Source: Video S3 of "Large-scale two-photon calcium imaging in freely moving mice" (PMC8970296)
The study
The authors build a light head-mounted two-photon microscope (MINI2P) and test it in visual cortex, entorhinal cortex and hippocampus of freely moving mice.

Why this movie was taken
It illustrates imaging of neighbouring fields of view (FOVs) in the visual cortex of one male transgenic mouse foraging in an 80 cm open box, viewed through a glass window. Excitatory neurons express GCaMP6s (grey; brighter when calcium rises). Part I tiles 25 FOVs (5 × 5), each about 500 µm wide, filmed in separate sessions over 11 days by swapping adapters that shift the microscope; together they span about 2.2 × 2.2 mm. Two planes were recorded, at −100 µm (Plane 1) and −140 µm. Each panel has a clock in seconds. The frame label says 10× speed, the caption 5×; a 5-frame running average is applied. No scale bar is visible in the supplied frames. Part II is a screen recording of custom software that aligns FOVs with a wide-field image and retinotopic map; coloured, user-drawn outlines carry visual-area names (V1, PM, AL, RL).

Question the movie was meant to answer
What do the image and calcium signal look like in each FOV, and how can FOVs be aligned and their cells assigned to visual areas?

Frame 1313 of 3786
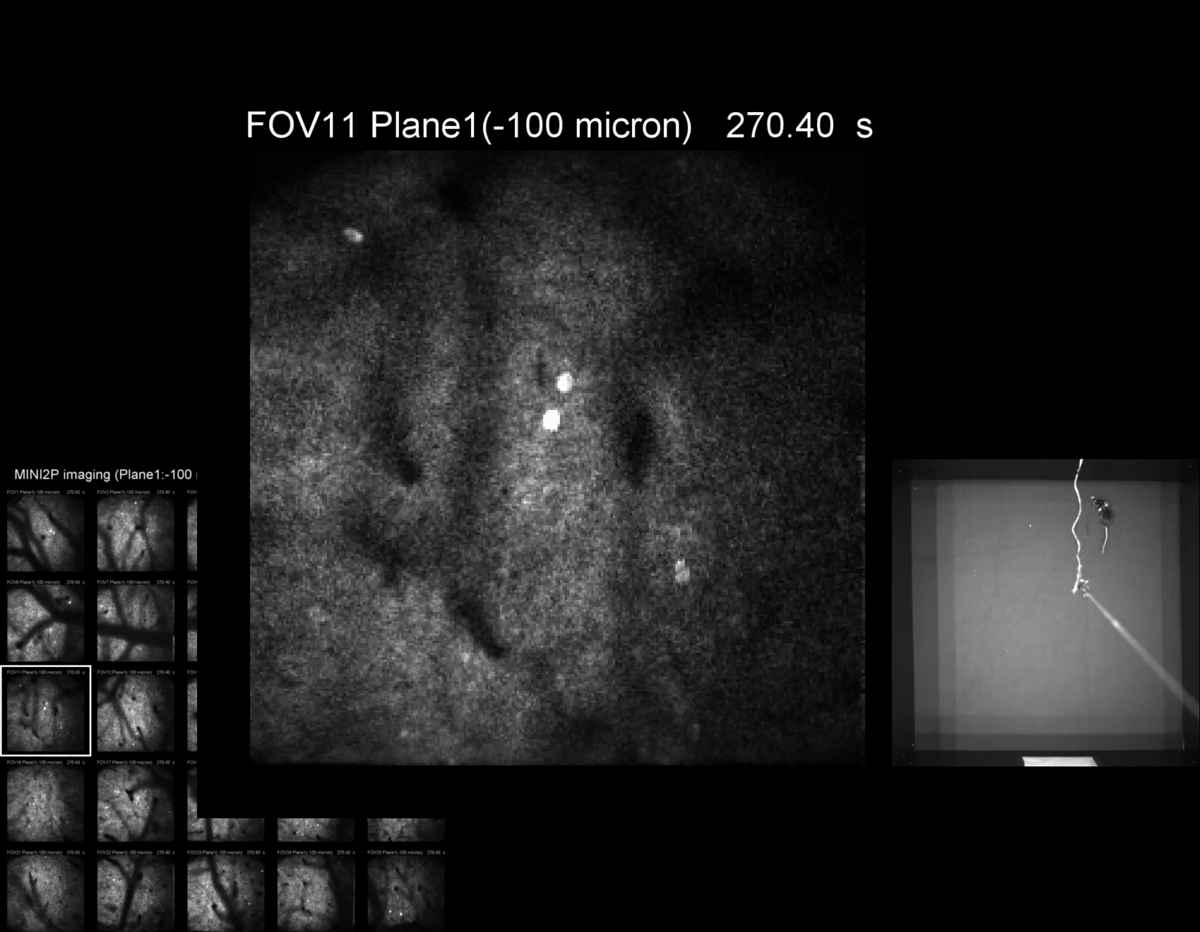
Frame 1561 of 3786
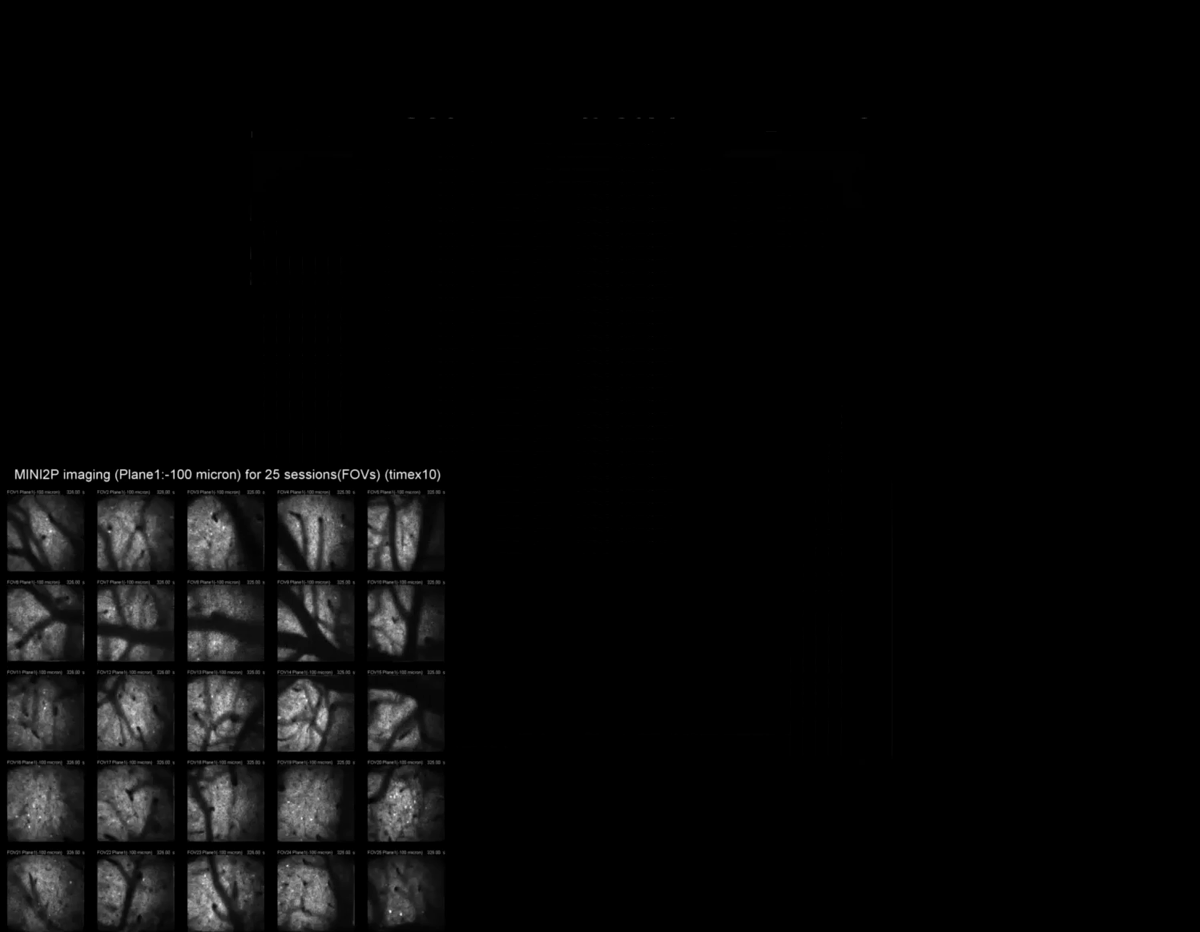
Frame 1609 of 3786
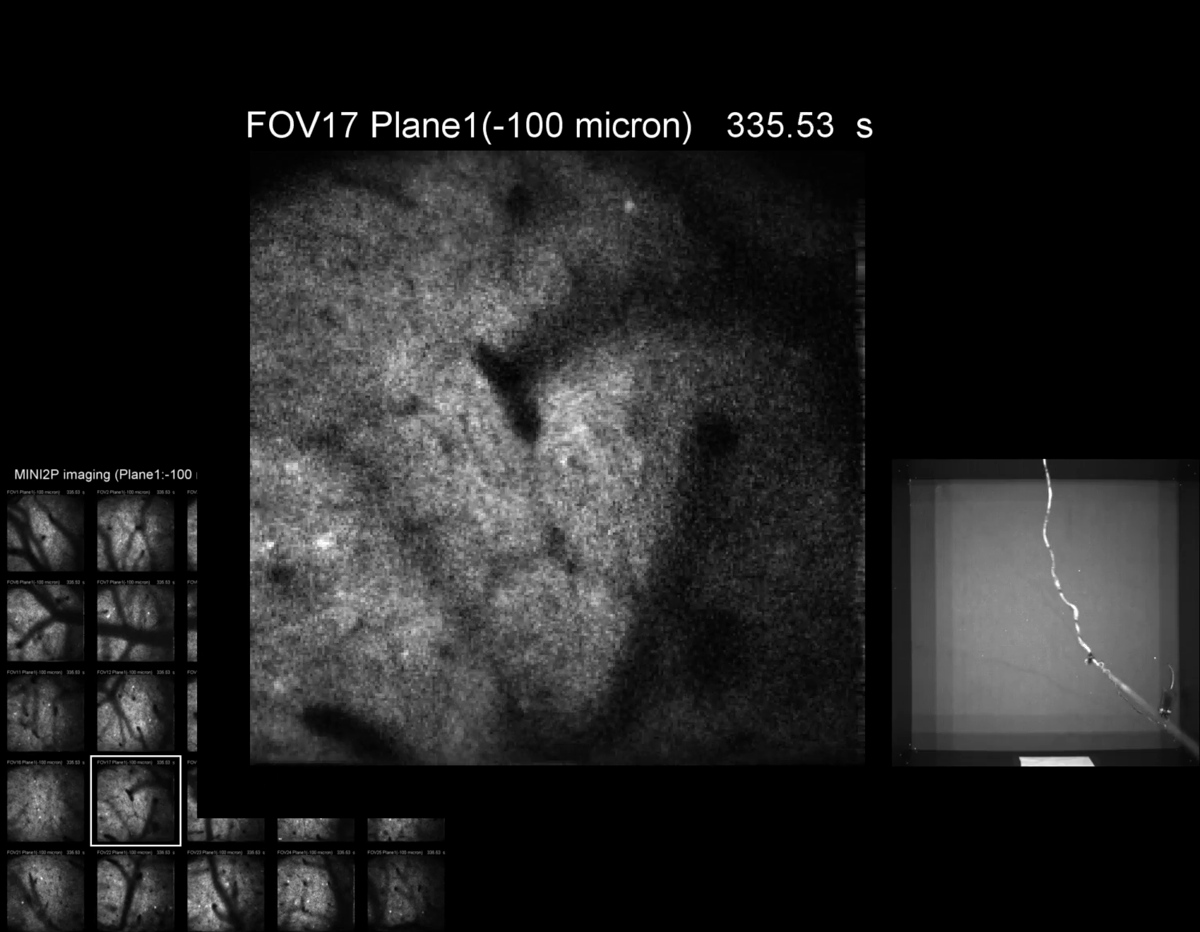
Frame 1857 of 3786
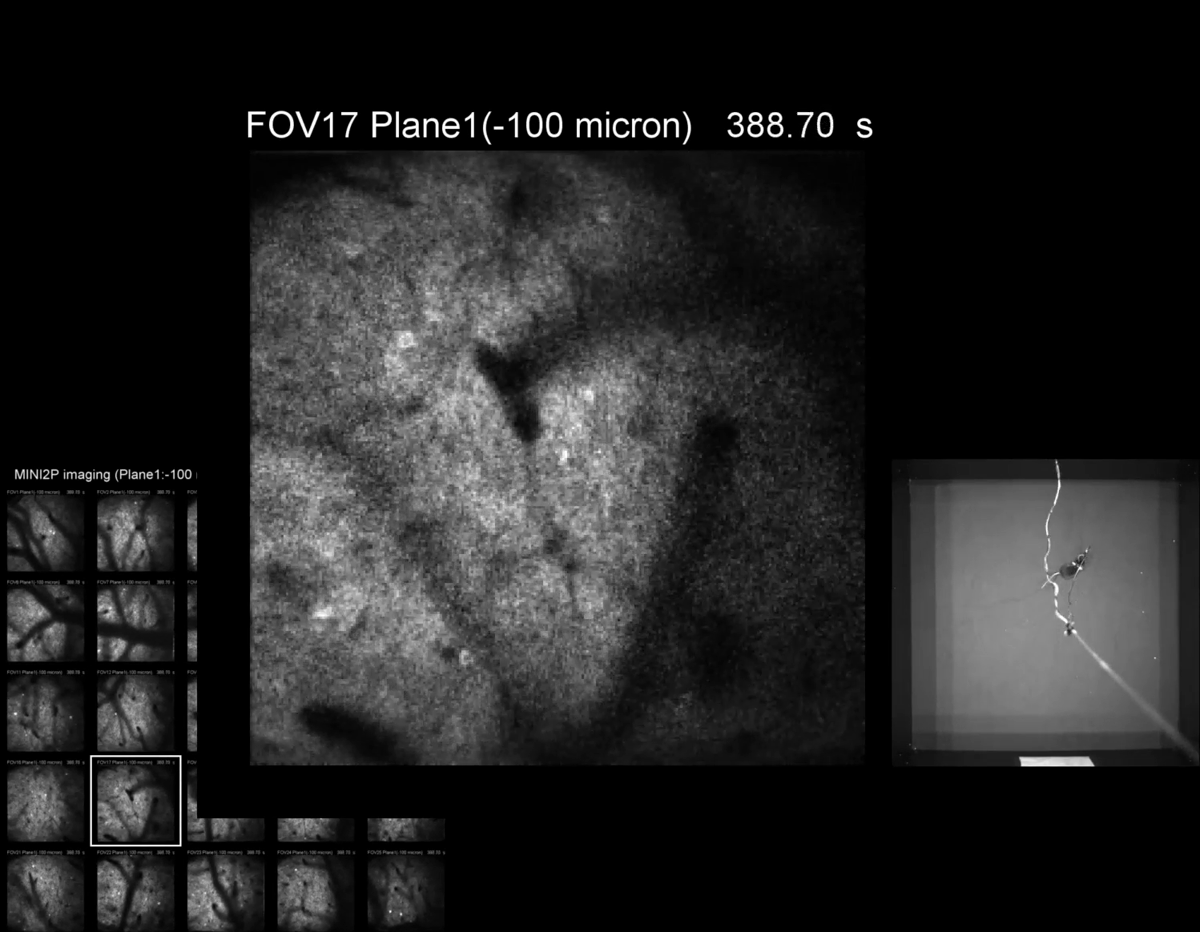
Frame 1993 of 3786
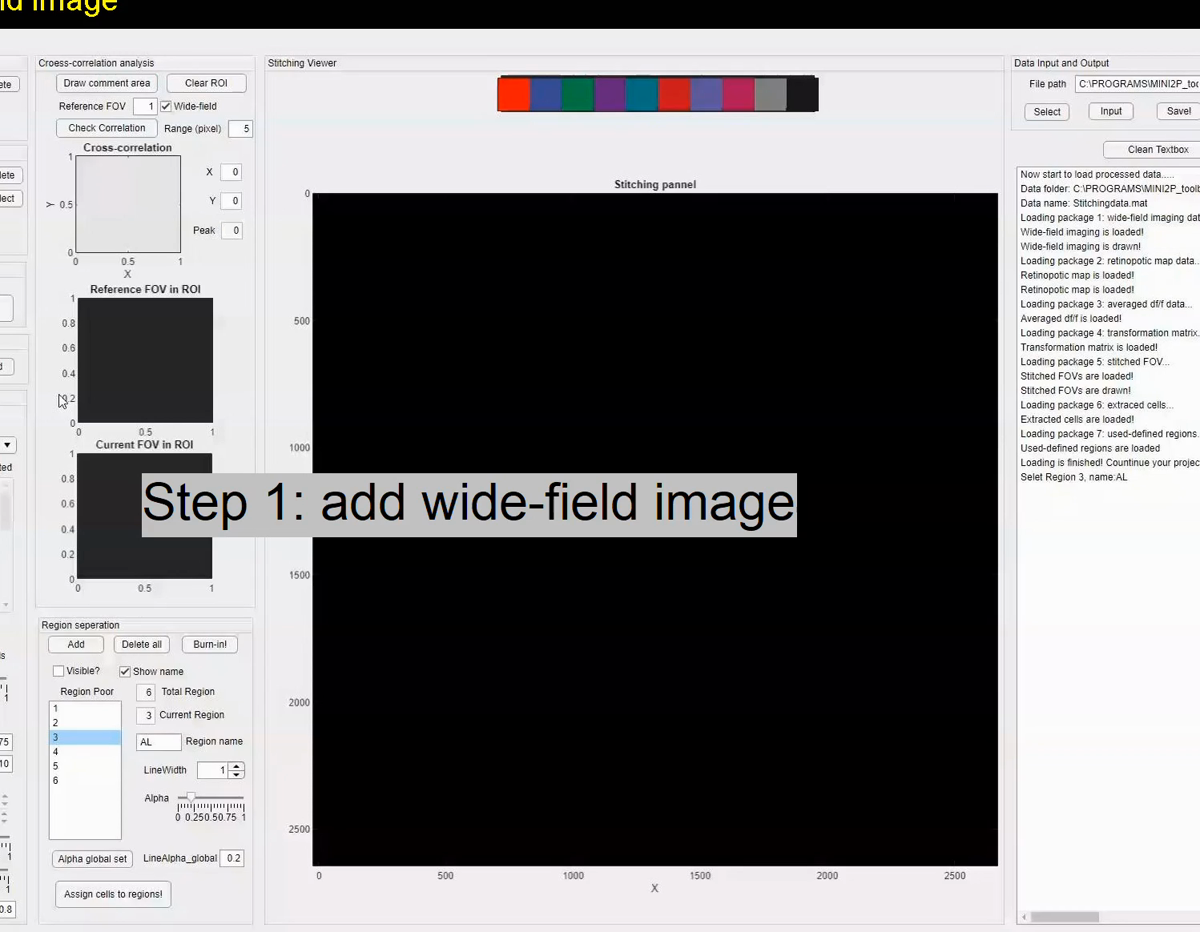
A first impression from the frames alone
FOV17 neurons in V1 swing together between busy and near-silent states without a simple link to box position. Seen: earlier notes record many cells bright near 360 and 380 s and near silence around 375 s, with the vessel wedge fixed. Two cells 45 µm apart and a more distant cell follow a similar course. The mouse stays in the same corner while some cells are active at 370–373 s and almost none at 375 s. Established: running, arousal and moving visual scenes can modulate V1 populations, and GCaMP6s stretches brief bursts over a second or more. Inference: a shared drive on a 10–20 s scale, such as locomotion, pupil-linked arousal or head and eye movement, may gate this patch. FOV2 and FOV11 look more staggered, so the strength of shared drive could differ by area or session. Only two main joint bouts are visible.

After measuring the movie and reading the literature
Visual cortex cells weakly rise and fall together
In short clips from a freely moving mouse, somewhat more visual-cortex cells than chance light up or fall quiet at the same moments; this is weak, is not special to one patch, and is only loosely tied to how much the animal moves.

Not testable here: the full session, pupil, gaze and head rotation are absent, so the cause of any shared swing cannot be settled. Tests that came out against the first reader's account: FOV17 is not special, its quiet state is not silent, and speed is a poor predictor in two of three close-ups.

Visual-cortex neurons in an awake mouse are not independent; running, head movement and alertness are known to move many at once. In FOV17, of 81 candidate cells up to 18 are active at 358–361 s, 4–6 at 375–376.5 s, and again up to 18 at 379.5–382.6 s. The count varies 1.7–2.2 times as much as independently shifted cells, while downward excursions do not. The image is steady and the trough frame is sharp. So a real but weak co-fluctuation is seen: mean pairwise correlation is 0.003–0.02, without distance dependence.

It is not peculiar to this patch. FOV2 and FOV11 vary as much, though with less clean controls. In an earlier window 13 of 25 FOVs exceed chance, 10 of 25 also exceed their own downward control, and FOV17 sits at the median. In Video S2, 3 of 4 planes repeat it; Video S1 does not repeat it cleanly. The same cells seemed to return in both bouts (18 of 81), but 19.6 are expected once cell and frame totals are kept.

Is movement the cause? The mouse stays in the corner around 375 s, as described, but has almost stopped, and the next bout comes as it leaves. That is one episode. The link with speed is nominal in FOV17 (rho 0.34, p 0.03), absent in FOV2 and FOV11, and p 0.08 pooled. In Video S2 it is rho 0.36 with tracking errors removed, but 0.16 (p 0.10) after slow trends are removed. In Video S1 motion energy predicts the count (0.39; 0.29 detrended), though image shift also follows it (0.17). FOV2 falls to 1–2 cells late in a stop that began busy. Self-motion or state is the likeliest account, by inference; arousal, gaze and scene remain open.

The paper, in the text and figures I examined, analyses tuning cell by cell, plus 22 escape-active VC cells, and plots no joint activity. The phenomenon is known: V1 population calcium rises with movement in free mice, and head movement modulates about 55% of V1 cells. What is left is an ordinary, weak example in one mouse's short clip.

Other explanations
1. Shared visual scene, gaze or internal arousal not reflected in body speed. About 20%. For: FOV2's busy-then-quiet stop; weak speed link. Against: nothing measured excludes it. Untestable here (no gaze, pupil or lighting record).

2. Motion, focus, neuropil or display artefact. About 10%. For: count correlates with frame brightness (r 0.69–0.75); downward controls are raised in FOV2, FOV11, mmc2 and several thumbnails. Against: in FOV17 and mmc3 downward controls are near 1, shifts are tiny, and the FOV17 trough frame is sharp.

3. Recurring FOV17-specific assembly. About 3%. For: 18 of 81 cells join both bouts against 6.1 under simple shifts. Against: 19.6 (sd 2.3) expected when each cell's activity and each frame's count are kept.

4. Place or head-direction tuning as main cause. About 5%. For: 6.1% place- and 11.7% direction-modulated VC cells in the paper. Against: the two bouts are at different places and roughly opposite headings.

5. Chance. About 2% for the FOV17 count variance; but a 10–20 s period is not established: autocorrelation is 0.44 at one sample, −0.35 at 4.5–6 s and 0.17–0.29 near 9–12 s.

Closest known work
Nearest, opened: PMC5383702, fibre photometry in freely moving mice. V1 layer 5 population calcium transients accompany movement and head raising, rotation and withdrawal, and almost none occur at rest. Same: shared V1 calcium rises in free movement. Differs: bulk layer 5 signal, and a far tighter movement link than here. Left as new: only that a weak shared component is visible among single cells at −100 µm (layer 2/3 in the paper) in one mouse's clips.

PMC6195680 (opened): about 55% of V1 cells modulated by head movement in the dark without locomotion, up or down; active and quiescent states differ in V1 LFP and pupil. Differs: tetrodes, with head and pupil measured.

PMC10089923 (opened by keyword): three-photon imaging in free mice; mobile versus stationary epochs alter L4 and L6 V1 activity. Differs: other layers, light/dark question.

PMC11575896 (abstract opening only): shared gain fluctuations across V1 in mouse and marmoset. Head-fixed with stimuli.

PMC5030095 (abstract opening only): locomotion and layer 2/3–4 V1 cells, head-fixed.

PMC9512619 (abstract opening only): a fidget signal broadcast across visual areas, in passively viewing mice.

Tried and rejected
- Recurring ensemble: FOV17 18 shared (null 19.6), FOV2 13 (11.1), FOV11 22 (22.3); 0 of 3 FOVs exceed a null keeping cell and frame totals.
- FOV17 unusually synchronous: rejected.
- Spatial clustering of correlated cells: none.
- Body turning as driver: rho 0.12, p 0.26, headings read by eye, 32 samples.
- Speed as full explanation: 1 of 3 close-ups nominal, none after correction; mmc3 link not significant after detrending.
- Defocus at 375 s: rejected.
- Automatic tracking in Video S3 failed on the dark rim; positions were read by eye. In mmc3, 14 tracker jumps; 36 of 222 samples excluded on retest.
- Limits: every 7th frame, 53–55 s per FOV, 8-bit video with a running average, candidate cells are local maxima chosen on the same clip, candidates not checked against Suite2p.

